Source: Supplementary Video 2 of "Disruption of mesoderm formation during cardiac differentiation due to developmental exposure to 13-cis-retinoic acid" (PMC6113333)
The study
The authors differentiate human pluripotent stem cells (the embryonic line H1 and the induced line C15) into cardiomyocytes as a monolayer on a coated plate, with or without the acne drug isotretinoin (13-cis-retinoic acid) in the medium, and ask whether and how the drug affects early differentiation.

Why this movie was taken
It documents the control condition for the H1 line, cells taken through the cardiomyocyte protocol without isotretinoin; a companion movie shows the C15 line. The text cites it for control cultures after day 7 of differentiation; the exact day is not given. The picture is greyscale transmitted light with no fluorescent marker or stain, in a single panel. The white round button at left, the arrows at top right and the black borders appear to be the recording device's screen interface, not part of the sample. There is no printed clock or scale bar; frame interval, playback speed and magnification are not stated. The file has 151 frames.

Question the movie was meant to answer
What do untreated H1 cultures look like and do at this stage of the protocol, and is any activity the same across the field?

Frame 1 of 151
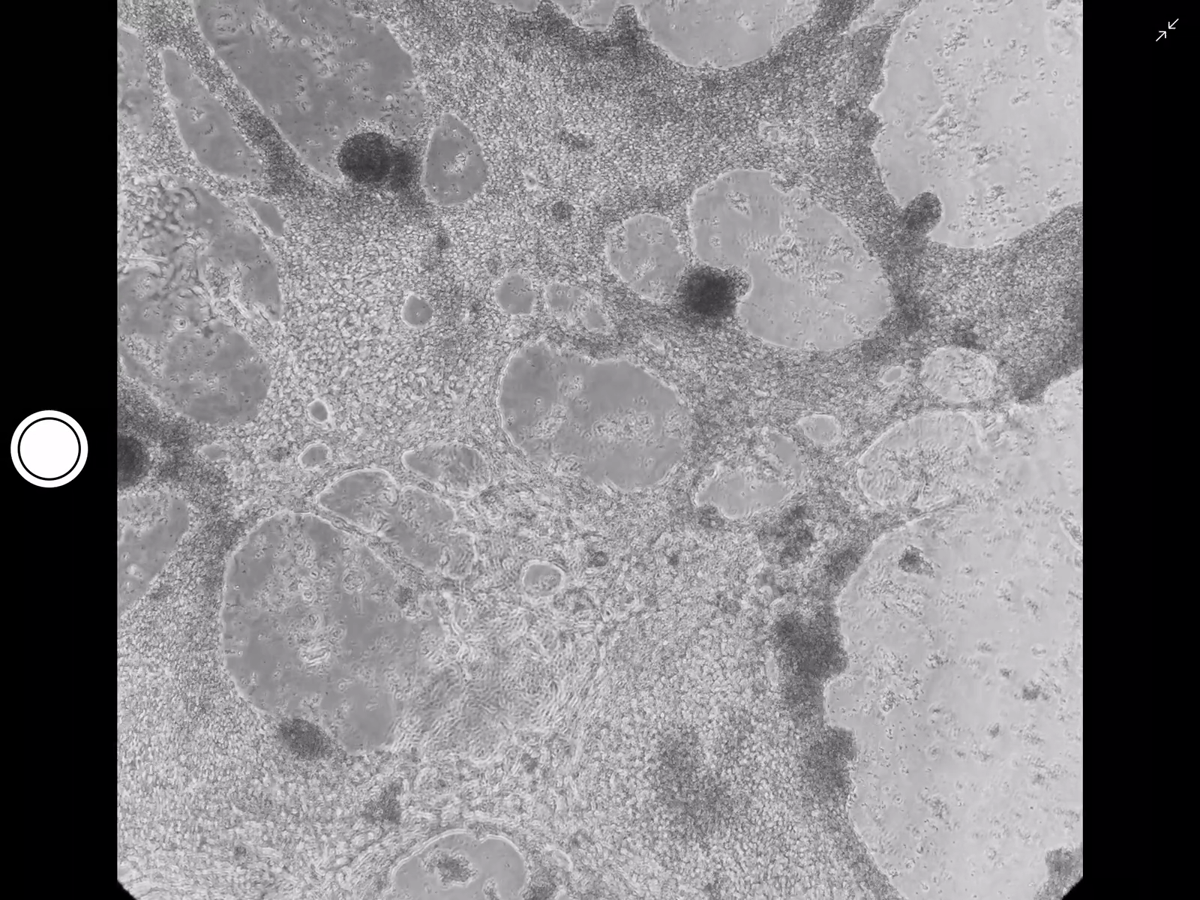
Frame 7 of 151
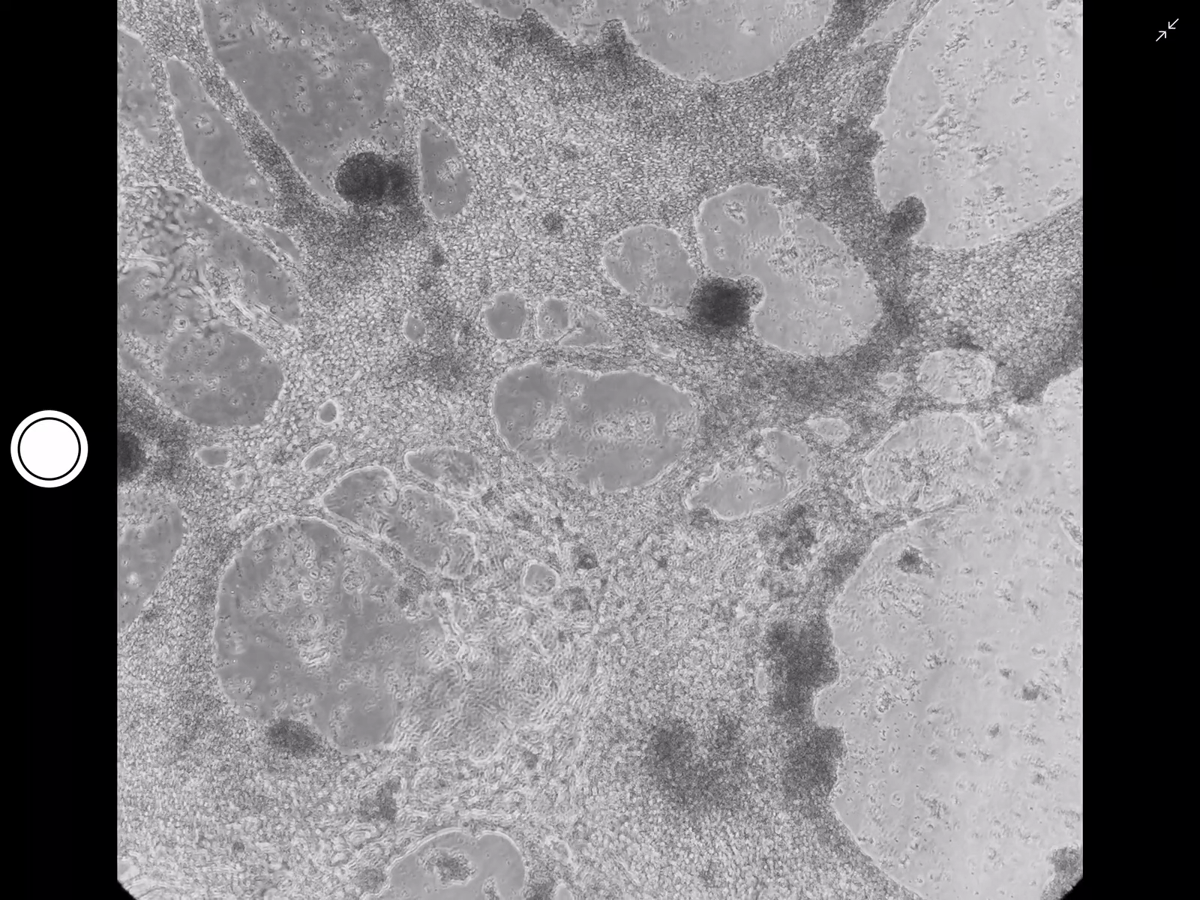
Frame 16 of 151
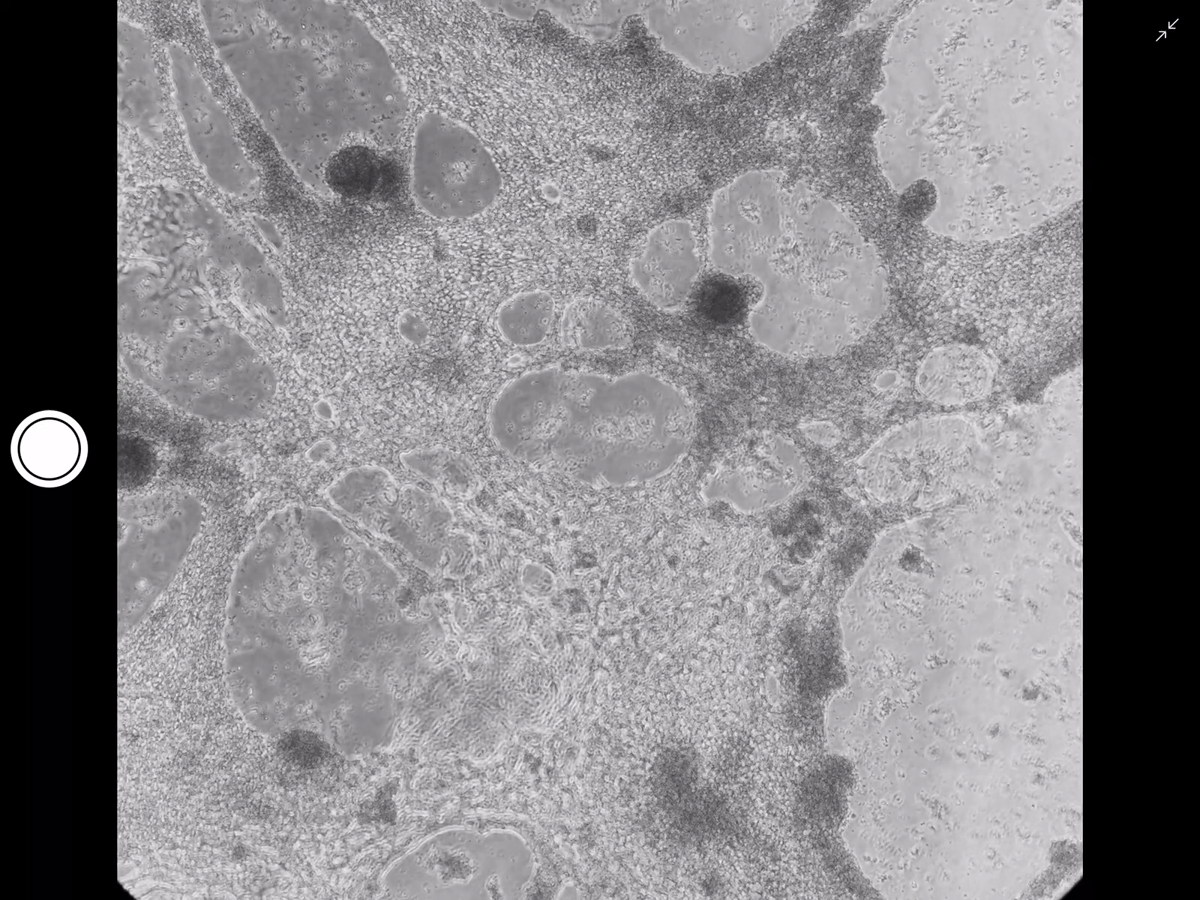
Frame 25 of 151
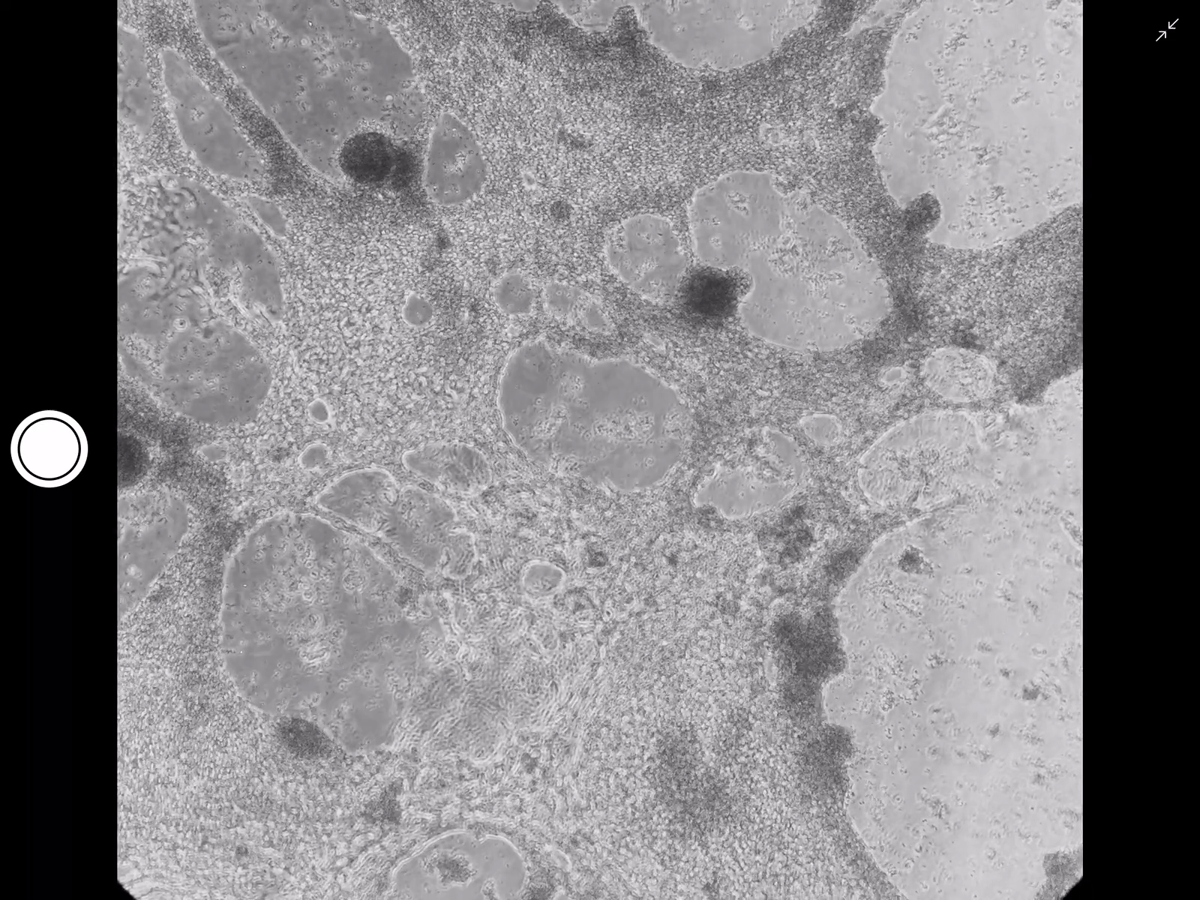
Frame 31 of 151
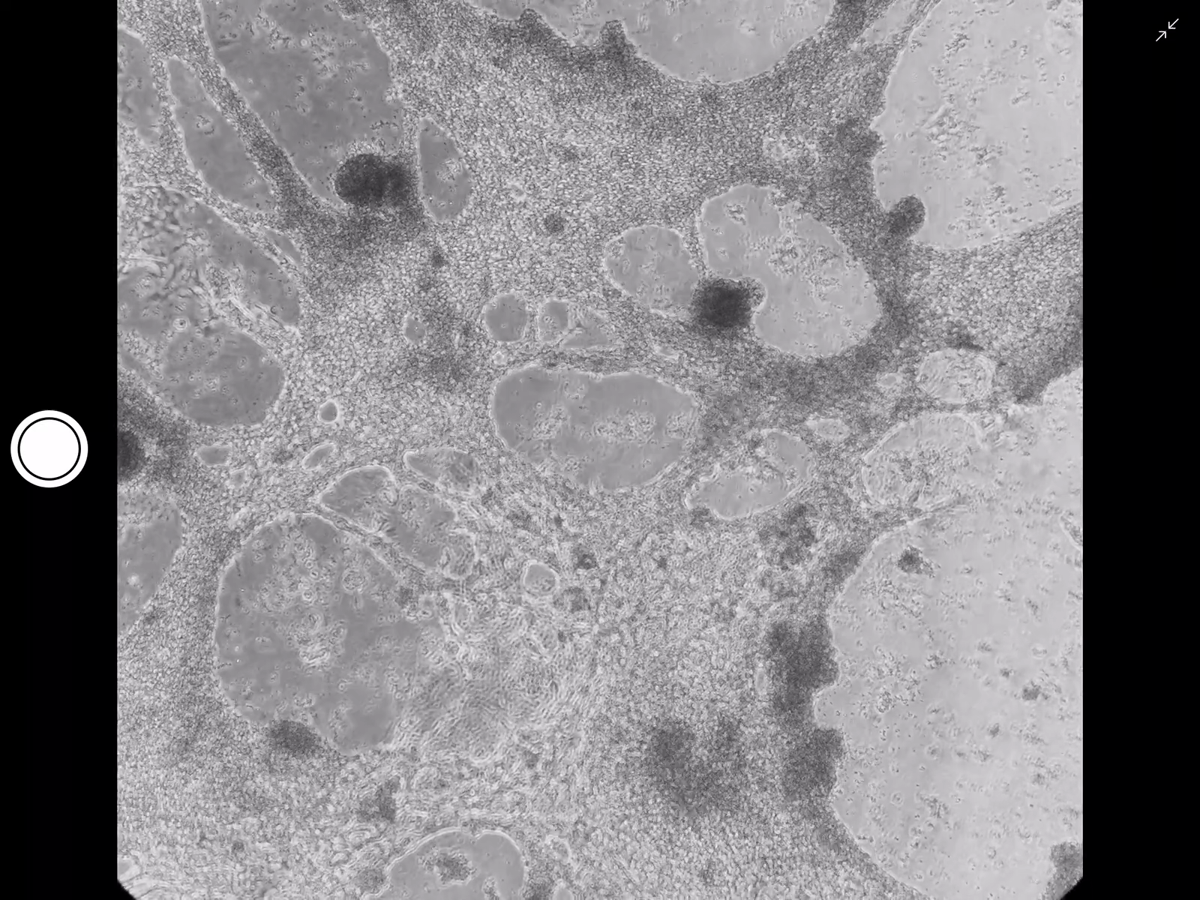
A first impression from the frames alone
Neighbouring tissue points trace closed loops in opposite directions instead of retracing their path. Seen by eye across the close-ups: the upper-left knob moves down, then left, then back up, then right (clockwise) in each cycle, for example frames 1, 9, 16, 22, 25 and again 49, 56, 63, 69, 72. The small dark cluster across the gap moves left, down, right and up (anticlockwise) over the same frames. Inference: a point pulled by one synchronous contraction should go out and back along nearly the same line. Loops imply that neighbours pull in turn from different directions, or that active shortening and passive recoil have different axes. The direction of rotation could report the local order of activation without a dye. The notes describe the separate displacements but not these orbits.

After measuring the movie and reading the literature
Beating heart-cell sheet moves in counter-rotating loops
In one movie of a beating sheet of human stem-cell-derived heart cells, most spots of tissue repeat a closed loop every beat, clockwise in some patches and anticlockwise in others, probably because contraction sweeps through the sheet as a wave instead of happening everywhere at once.

The cause is not directly tested: the files contain no calcium, voltage or paced recording, and the proposal that rotation sense reports activation order came out weak. The motion itself is clear.

When heart muscle shortens everywhere at once, a spot of tissue should go out and back along one line. In this untreated H1 culture most spots do not. The dense knob at upper left circles clockwise each beat and the dark cluster across the neighbouring gap circles anticlockwise, with outward and return paths 8-10 pixels apart against about 0.4 pixel of noise. Over the sheet, 6,942 of 7,374 grid points keep one sense in all six beats, 2,790 clockwise and 4,152 anticlockwise; separate landmark matching finds 111 of 114. Cell-free gaps stay still, so the camera is not responsible. About a fifth of points are not clearly open, the central knob among them.

Why loops? One spatial pattern of pull that rises and falls, even with a uniform viscous lag, moves each point along one line (inference; the synchronous lattice gives zero loop area). Loops need pulls from different directions at different times. The measured shortening looks like a travelling wave: two equal strain modes, peak times spread over the whole cycle, wavelength under half the field. A lattice with the real outline and such waves gives loops as open, in both senses. A simple rule, tissue drawn upstream, inward, then downstream, gives the sense at 83% of points, in 46 of 50 blocks, and at 4,181 of 5,036 points when phase and sense come from different beats. This is repeatable but not independent, because strain and loops come from the same displacements.

Against it, the lattice driven by measured phases recovers sense at only 55-69% of points, the rule gives 62%, 44% and 58% in the other movies, and openness does not follow local wavelength. Edges, gaps and uneven stiffness or relaxation probably matter too; complex contraction on rigid plates is known. Re-entry was not established.

All three other movies show loops of steady sense, but narrow: median circularity 0.13-0.26 against 0.57. Openness ranks with how far motion departs from one mode in 4 of 4 movies, though not proportionally. One movie per condition says nothing about the drug.

The source paper uses the movie only to show beating. Closed heart-surface loops and contraction waves in such sheets are known; a mosaic of opposite orbits was not found. It is a robust but modest new case.

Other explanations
1. Regional heterogeneity: near-synchronous activation, but regions differ in force, relaxation rate or adhesion, so pull and recoil have different axes. About 15% as main cause here, likely a contributor. For: PMC9299844 reports multiphasic motion on rigid plates despite identical action potentials; weak sense prediction; may dominate in the C15 movies. Against: two equal strain modes and smoothly advancing phase over a whole cycle.
2. Uniform viscoelastic hysteresis, as PMC5387404 reads its heart-surface loops. Under 3%. A uniform lag on one spatial pattern still retraces a line (inference); displacement here has two large modes, 57% and 40%. A non-uniform lag belongs to rival 1.
3. Camera, stage, focus or compression artefact. Under 1%: gaps still, opposite senses in one frame, loops repeatable, two tracking methods agree.
4. Out-of-plane tilt of thick knobs. Under 2%: flat neighbouring tissue makes the same loops.
5. Sub-case of the best explanation: the wave circulates round a gap (re-entry). About 15%, not established: rings round three gaps gave zero phase winding (two only 67-71% in tissue); the lower-left ring gave -2 but was 54% in tissue with strain down to 0.02.

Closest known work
Nearest: PMC5387404 (passages read): closed, counterclockwise, beat-conserved trajectory of a marker on a beating heart surface, called a hysteresis loop from viscoelasticity. Same: a closed, repeatable loop. Differs: whole heart, a marker placed on a selected area, no neighbouring opposite senses, no wave explanation.

Others (passages only):
- PMC7511828: motion vectors and electrodes in human iPSC-cardiomyocyte sheets; contraction and relaxation waves start at different sites, direction varies with pacing site. No loops in the passages read.
- PMC9299844: multiphasic contraction of iPSC-cardiomyocyte monolayers on rigid substrates. No orbits or sense map in the passages read.
- PMC13586264: label-free isochrones of planar and spiral contraction waves in iPSC-cardiomyocyte syncytia; timing from speckle, not material paths.
- PMC6895104: image-correlation strain, synchrony and propagation maps; no loops in the passages read.
- PMC4452796: re-entry in rat monolayers by calcium imaging; context.
- PMC4312577, PMC5591919 (keyword reads): syncytium kinematics; no match for loop, hysteresis or trajectory.

Left as new: only the mosaic of adjoining clockwise and anticlockwise orbits in a flat cultured sheet.

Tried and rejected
- Rotation sense as a readout of activation order: lattice match 55-69%; wave rule 62%, 44% and 58% in the other three movies. Rejected as a general readout.
- Re-entry round a gap: an automatic charge near the central gap was not supported by explicit rings. Not claimed.
- Local wavelength as the control of loop openness: medians 0.65, 0.58, 0.62, 0.56 across quartiles, no clear trend.
- Dense flow in H1 pre-treated: 27% unexplained, replaced by landmarks.
- Physical speeds: no scale bar or frame interval. Drug or line effect: one movie each.

